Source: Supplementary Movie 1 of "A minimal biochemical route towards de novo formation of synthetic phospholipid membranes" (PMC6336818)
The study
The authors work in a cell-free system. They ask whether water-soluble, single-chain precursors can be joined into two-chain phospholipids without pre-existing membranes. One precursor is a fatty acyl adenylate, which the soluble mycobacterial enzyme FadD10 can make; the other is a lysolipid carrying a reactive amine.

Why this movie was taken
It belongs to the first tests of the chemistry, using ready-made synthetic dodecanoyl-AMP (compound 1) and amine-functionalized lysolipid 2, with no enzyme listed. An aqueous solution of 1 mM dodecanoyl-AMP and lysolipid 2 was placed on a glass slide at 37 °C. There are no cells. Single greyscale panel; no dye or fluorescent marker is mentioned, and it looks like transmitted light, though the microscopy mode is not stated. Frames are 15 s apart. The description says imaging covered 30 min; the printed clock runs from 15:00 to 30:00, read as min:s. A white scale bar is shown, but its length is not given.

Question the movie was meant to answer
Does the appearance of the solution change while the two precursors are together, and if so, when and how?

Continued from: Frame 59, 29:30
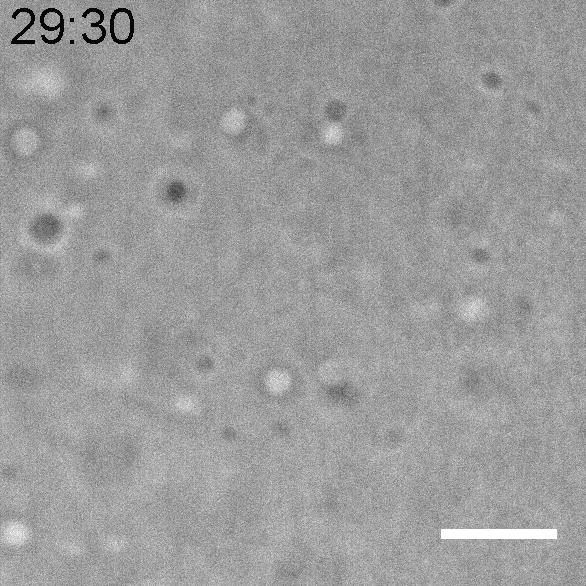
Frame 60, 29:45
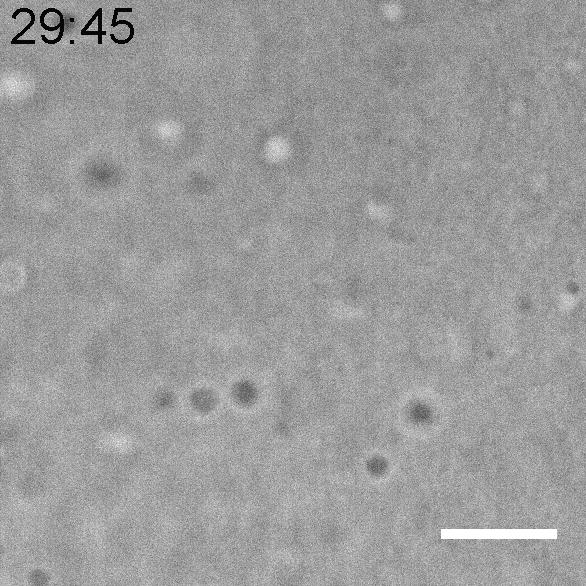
The lipid assemblies remain a dispersed, mobile population with no clear growth, and the case for lasting adhesion weakens. Neither close pair from 29:30 can be identified at 29:45. A blurred dark body at upper left could be the larger partner of the left pair, but no small bright neighbour lies at its edge. The pair may have separated, drifted out of focus or never been joined.

Three dark round bodies now lie almost in a row below centre, with visible gaps, so they show proximity but not contact or fusion. They and two other sharp discs are at most about a quarter of the scale bar wide.

A body at the left edge shows a thin bright rim around an interior close to background, the reverse of the earlier dark rims. A vesicle enclosing watery solution could look like this slightly out of focus, but so could a defocused droplet, so the membrane question stays open.

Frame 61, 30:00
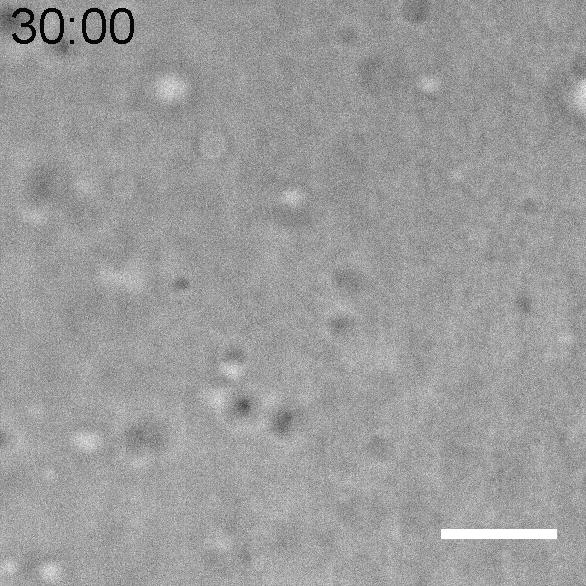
The lipid assemblies persist to the end of the recording as a dispersed, mobile population, with no clear growth or loss since 29:45. The sharp discs of that frame have mostly given way to blurred dark and bright bodies, probably through drift in depth. The row of three is no longer recognisable. Several dark and bright bodies now crowd near its former place, but no fusion is resolved.

A faint body at upper left has a thin bright rim around an interior close to background, about a quarter of the scale bar wide. It repeats the outline seen at the left edge at 29:45, modestly favouring a watery vesicle without excluding a defocused droplet.

The movie therefore shows a long clear phase, abrupt appearance around 24–25 min and persistence for five more. This fits two-chain phospholipid accumulating past an assembly threshold, but imaging alone proves neither the amide bond nor a bilayer; that needs product analysis, membrane staining and single-precursor controls.

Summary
Two water-soluble, single-chain amphiphiles meet here without cells, enzyme or added membrane. The amine of lysolipid 2 should attack dodecanoyl-AMP, release AMP and leave an amide-linked, two-chain phospholipid, which tends to form bilayers rather than micelles. The movie shows only the physical outcome. From 15:00 to 23:30 no population of assemblies was visible; product could already have been present in mixed micelles or unresolved vesicles. Two debris-like spots stayed fixed, and one elongated body of unknown nature drifted across from 21:45 to 23:30, turning as it went. About five faint specks appeared at 23:45 in separate parts of the field, the number roughly doubled every 15 s until 24:30, and many dozens of mobile bodies were present by 24:45–25:00. From 25:00 to about 27:00 visible bodies became more numerous, larger and better defined, with round outlines that indicate a fluid phase or flexible membrane. From 27:00 to 30:00 they persisted, mostly up to about a quarter of the scale bar wide, with one about a third at 29:00. The number of distinct bodies rose only modestly up to about 29:00, then fell back, and no fusion was evident. Product crossing an assembly threshold probably explains this sequence.

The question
Yes, the solution's appearance changes. The movie answers clearly that it changes, and when, within the recorded window: no population of bodies at 15:00, first specks at 23:45, and many suspended bodies by 24:45–25:00. The manner is answered partly. Specks are joined by small edged discs from 25:15 and larger round bodies by 26:15–27:00, some rimmed (26:15, 28:00, 28:45, 29:00), and such bodies remain at 30:00. Rims fit vesicles, but defocused droplets can look similar. The movie does not show that amide phospholipid formed, and without single-precursor controls it cannot exclude other lipid phases. Specks arise across the whole field together, which makes simple inflow from one side less likely. The first 15 minutes are not shown.

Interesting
1. The bodies emerge within about a minute after a long clear phase. This could mean micelles saturating with product, delayed nucleation, or new membrane speeding coupling. Confidence in abruptness is high for this field, but low for the mechanism. Mass spectrometry alongside light scattering would separate chemistry from assembly; adding preformed vesicles would test whether they shorten the lag.

2. Rimmed, pale bodies coexist with filled ones. They may be vesicles alongside droplets or multilamellar lipid, or one kind at different depths. Confidence is low. Membrane dye with z-stacks, trapping of a water-soluble dye and cryo-electron microscopy would distinguish these.

3. After 27:00 sizes largely level off and close neighbours show no resolved fusion. Precursor may be running out, or surfaces may resist merging. Confidence is moderate for the plateau and low for its cause, since most bodies cannot be tracked. Faster imaging, a lipid-mixing FRET assay and late precursor addition would test both.

